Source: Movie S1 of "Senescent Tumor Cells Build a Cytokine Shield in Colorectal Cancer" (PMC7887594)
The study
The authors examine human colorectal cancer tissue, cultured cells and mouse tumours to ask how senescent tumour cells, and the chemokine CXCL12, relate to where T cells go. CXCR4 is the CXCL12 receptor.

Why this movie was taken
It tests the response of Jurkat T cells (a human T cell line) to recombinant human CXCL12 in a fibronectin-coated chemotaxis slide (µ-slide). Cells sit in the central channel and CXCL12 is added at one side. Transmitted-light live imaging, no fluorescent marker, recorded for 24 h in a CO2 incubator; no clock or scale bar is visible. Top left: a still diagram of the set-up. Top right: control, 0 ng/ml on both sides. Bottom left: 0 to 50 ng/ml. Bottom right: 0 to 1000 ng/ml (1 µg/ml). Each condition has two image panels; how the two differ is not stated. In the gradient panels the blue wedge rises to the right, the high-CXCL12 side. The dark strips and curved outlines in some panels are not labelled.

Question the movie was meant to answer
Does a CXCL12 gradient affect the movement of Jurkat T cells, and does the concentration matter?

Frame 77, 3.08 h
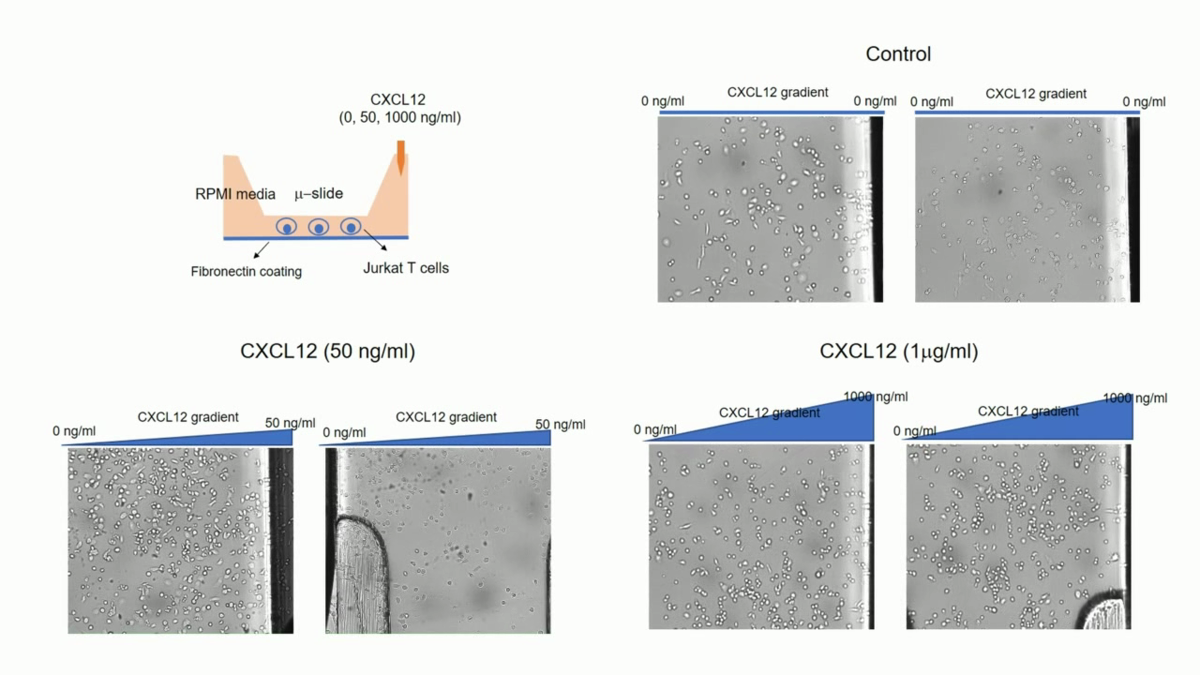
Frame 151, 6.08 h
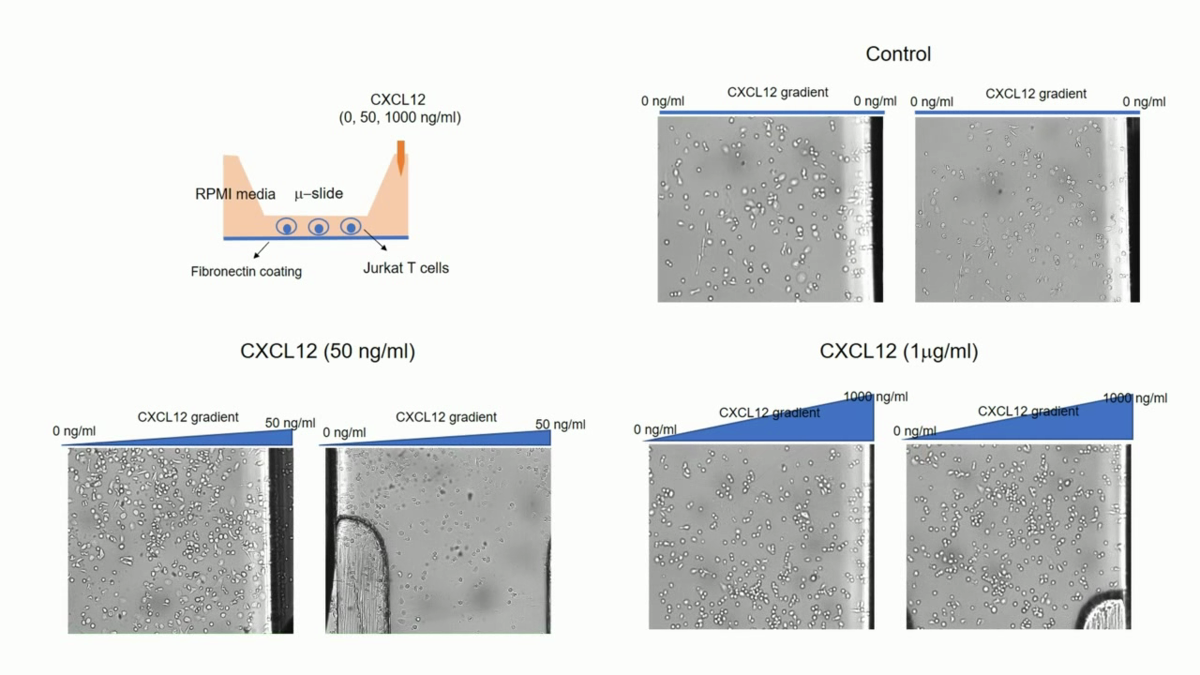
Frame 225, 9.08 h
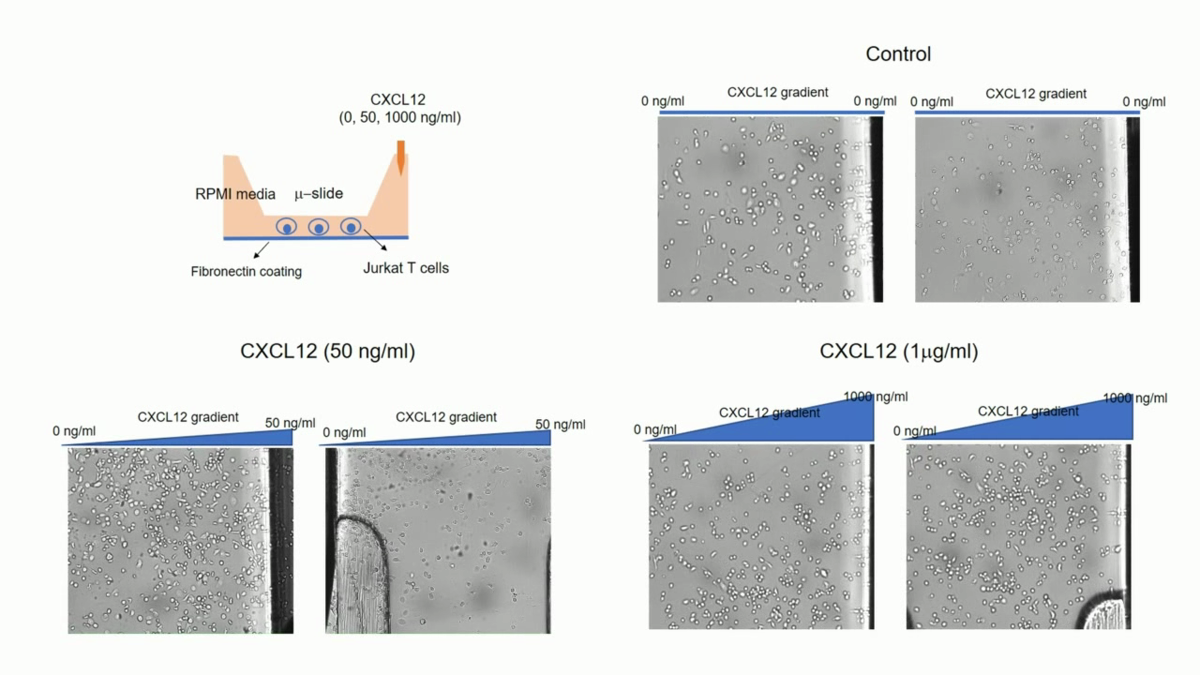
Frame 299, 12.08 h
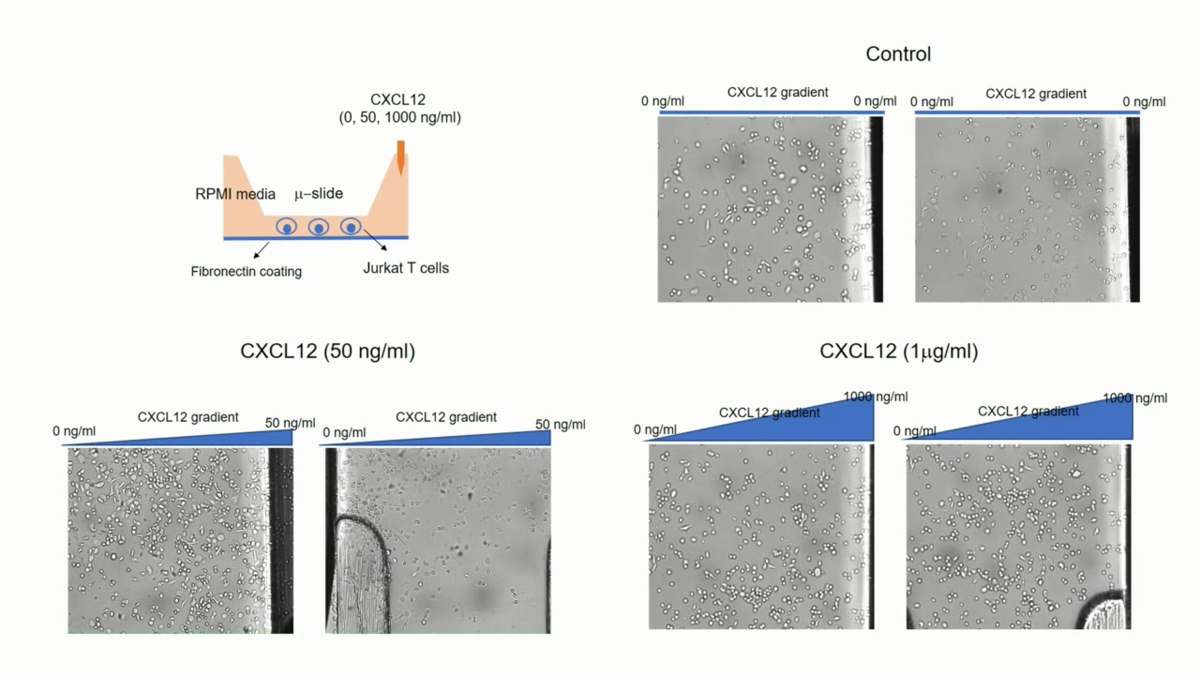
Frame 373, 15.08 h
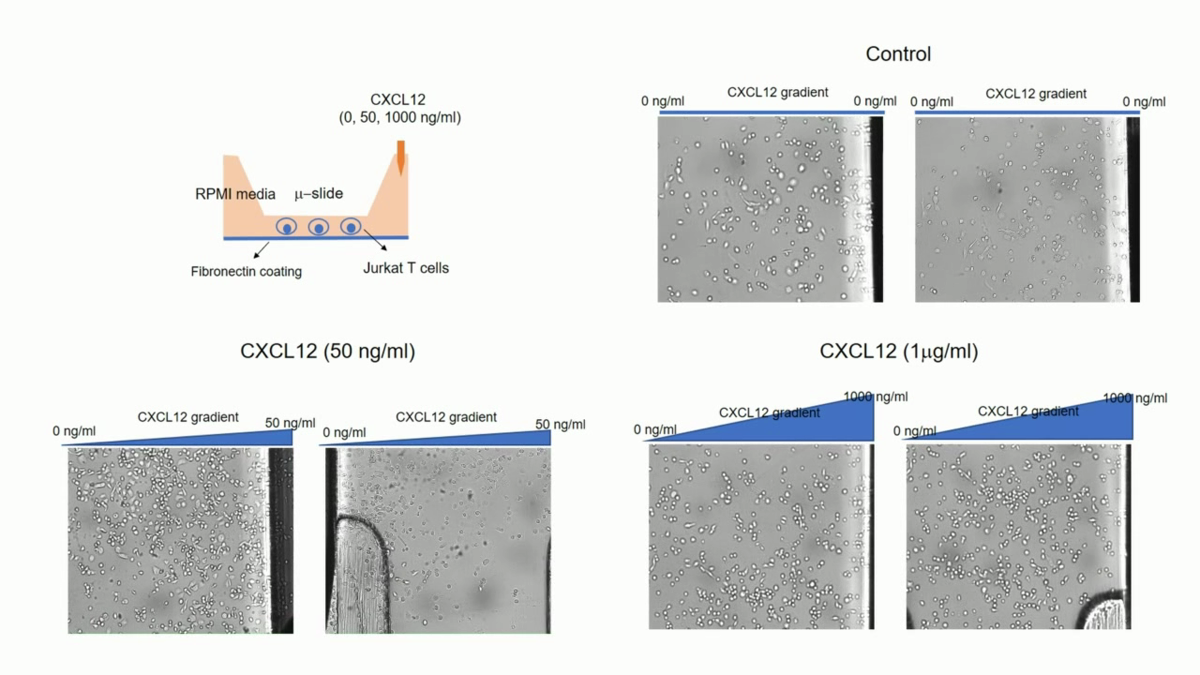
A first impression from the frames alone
The low CXCL12 dose steers Jurkat cells and a 20-fold higher dose does not, with no sign of repulsion. Seen: in both 50 ng/ml panels most clearly moving cells go toward the high side, over 90% early in the first panel. At 1 µg/ml and in the control the moves cancel. Known: other work reports Jurkat cells steering in CXCL12 averaging 25 nM but not 75 nM. Inference: 1 µg/ml occupies or removes CXCR4 so evenly that front and rear cannot be told apart. In tissue, a very rich CXCL12 source could then leave T cells unsteered without repelling them. The movie does not measure CXCR4.

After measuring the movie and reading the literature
Low, not high, CXCL12 steers Jurkat cells
In a 0–50 ng/ml CXCL12 gradient 493 of 543 travelling Jurkat cell tracks went towards the chemokine, against 67 of 148 in a 0–1000 ng/ml gradient; the source paper already reports this loss of steering, and the movie cannot rule out weak repulsion at the high dose.

First, what could not be shown. The reader's 'no sign of repulsion' is not established. At 1 µg/ml 67 of 148 travelling tracks went towards CXCL12, which does not differ from half (37–54%), but it is lower than the pooled controls, 124 of 212 (p = 0.014). One control panel drives that gap: against the other, p = 0.31. Beads, CXCR4 blockade and receptor imaging would be needed for cause, and cannot be run on this movie.

What is seen is clear. T cells follow CXCL12 through CXCR4, and at 50 ng/ml 493 of 543 travelling Jurkat tracks went towards it, in both panels (327/365 and 166/178). At 1 µg/ml neither panel showed attraction (37/78 and 30/70). Different link distances and a tracking-free correlation agree. Debris stayed fixed while cells moved, jitter was at most 0.5 px, and no repeated frames were found. Small contrary signs exist: a slight vertical bias in two panels, a 0.31 px shift of still tracks in one 50 ng/ml panel, and a bias that decays there from 88% to 63%. None approaches the 50 ng/ml effect in size. Tracks are fragments from perhaps one slide per dose, so these counts are not independent cells or experiments.

The paper already reports this. Its text says that 50 ng/ml attracts and 1 µg/ml removes directionality, citing this movie; Fig. 4B plots it. Fig. S5 adds a dose series, AMD3100 and primary CD8 cells. Fig. 4G–H and S6 show CXCR4 leaving the Jurkat surface, being degraded and recovering poorly. The reader's mechanism is the authors' own, in part demonstrated by them. That front and rear receptor use becomes too even to compare is untested. An earlier study of Jurkat cells found steering at 25 nM and not at 75 nM CXCL12.

Fig. 4B gives 53 of 75 high-dose cells moving away. My counts are more even, but whether they differ depends on selection: p = 0.03 for all movers, p = 0.09 for the 75 most displaced. I do not claim a contradiction.

Movie S2 weakens from 89% to 74% towards the source near CXCL12-expressing cells, loosely consistent. Movie S3 does not test steering.

Verdict: steering at the low dose and its loss at the high dose are real and already published in the source; the absence of repulsion is undecided.

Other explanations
1. Weak true repulsion at 1 µg/ml on top of lost attraction (about 30%). For: 1 µg/ml v control p = 0.014; Fig. 4B, 53 left and 22 right. Against: 67/148 does not differ from half (37–54%); only one of two controls differs from it; image correlation has no steady sign; Fig. S5D values at 1000 ng/ml sit near zero.
2. Passive flow or drift at 50 ng/ml (about 3%). For: a 0.31 px shift of still tracks in panel 1. Against: no such shift in panel 2, fixed debris, jitter at most 0.5 px, and AMD3100 abolishes the response in the paper. Beads were not used.
3. A failed gradient or poor cells on the 1 µg/ml slide (about 10%). Against: the paper's dose series and primary CD8 cells agree. Motility evidence is mixed: long movers 17% and 16% v 32% in same-magnification control 1, but 9% v 12% by fixed windows.
4. Tracking artefact (about 2%). Against: tracking-free correlation agrees, and so do three link radii.

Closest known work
PMC7887594 (source, opened): same cells, device, doses and conclusion. Nothing of the main claim is left as new.

PMC7231302 (opened) is the nearest other paper: Jurkat cells on fibronectin steer in CXCL12 at an average of 25 nM, while at 75 nM they 'migrated away' with behaviour closer to random, read as saturation. Same effect and cell type, published 2020; differs in device, fixed slope and unreduced motility.

Not opened (titles and openings only): PMC12375069, PMC8082172, PMC9105267 (CXCL12 and T-cell exclusion); PMC4732661 (dose-dependent attraction or repulsion of T-ALL cells to S1P).

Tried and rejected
Looped or repeated frames: none found.
Drift: at most 0.5 px.
Link radius 4, 7 and 10 px: same direction result.
Attraction surviving at the low-CXCL12 edge of the 1 µg/ml panels: 46% and 39% right in the left third (24 and 18 tracks), so none seen.
A contradiction between the movie and Fig. 4B: withdrawn as a claim, since it fails on the 75 most displaced tracks.
My earlier statement that the control 1 right bias fades: withdrawn; it holds in cell-diameter thresholds and bootstrap.
Arrest at 1 µg/ml: measures disagree; not claimed.

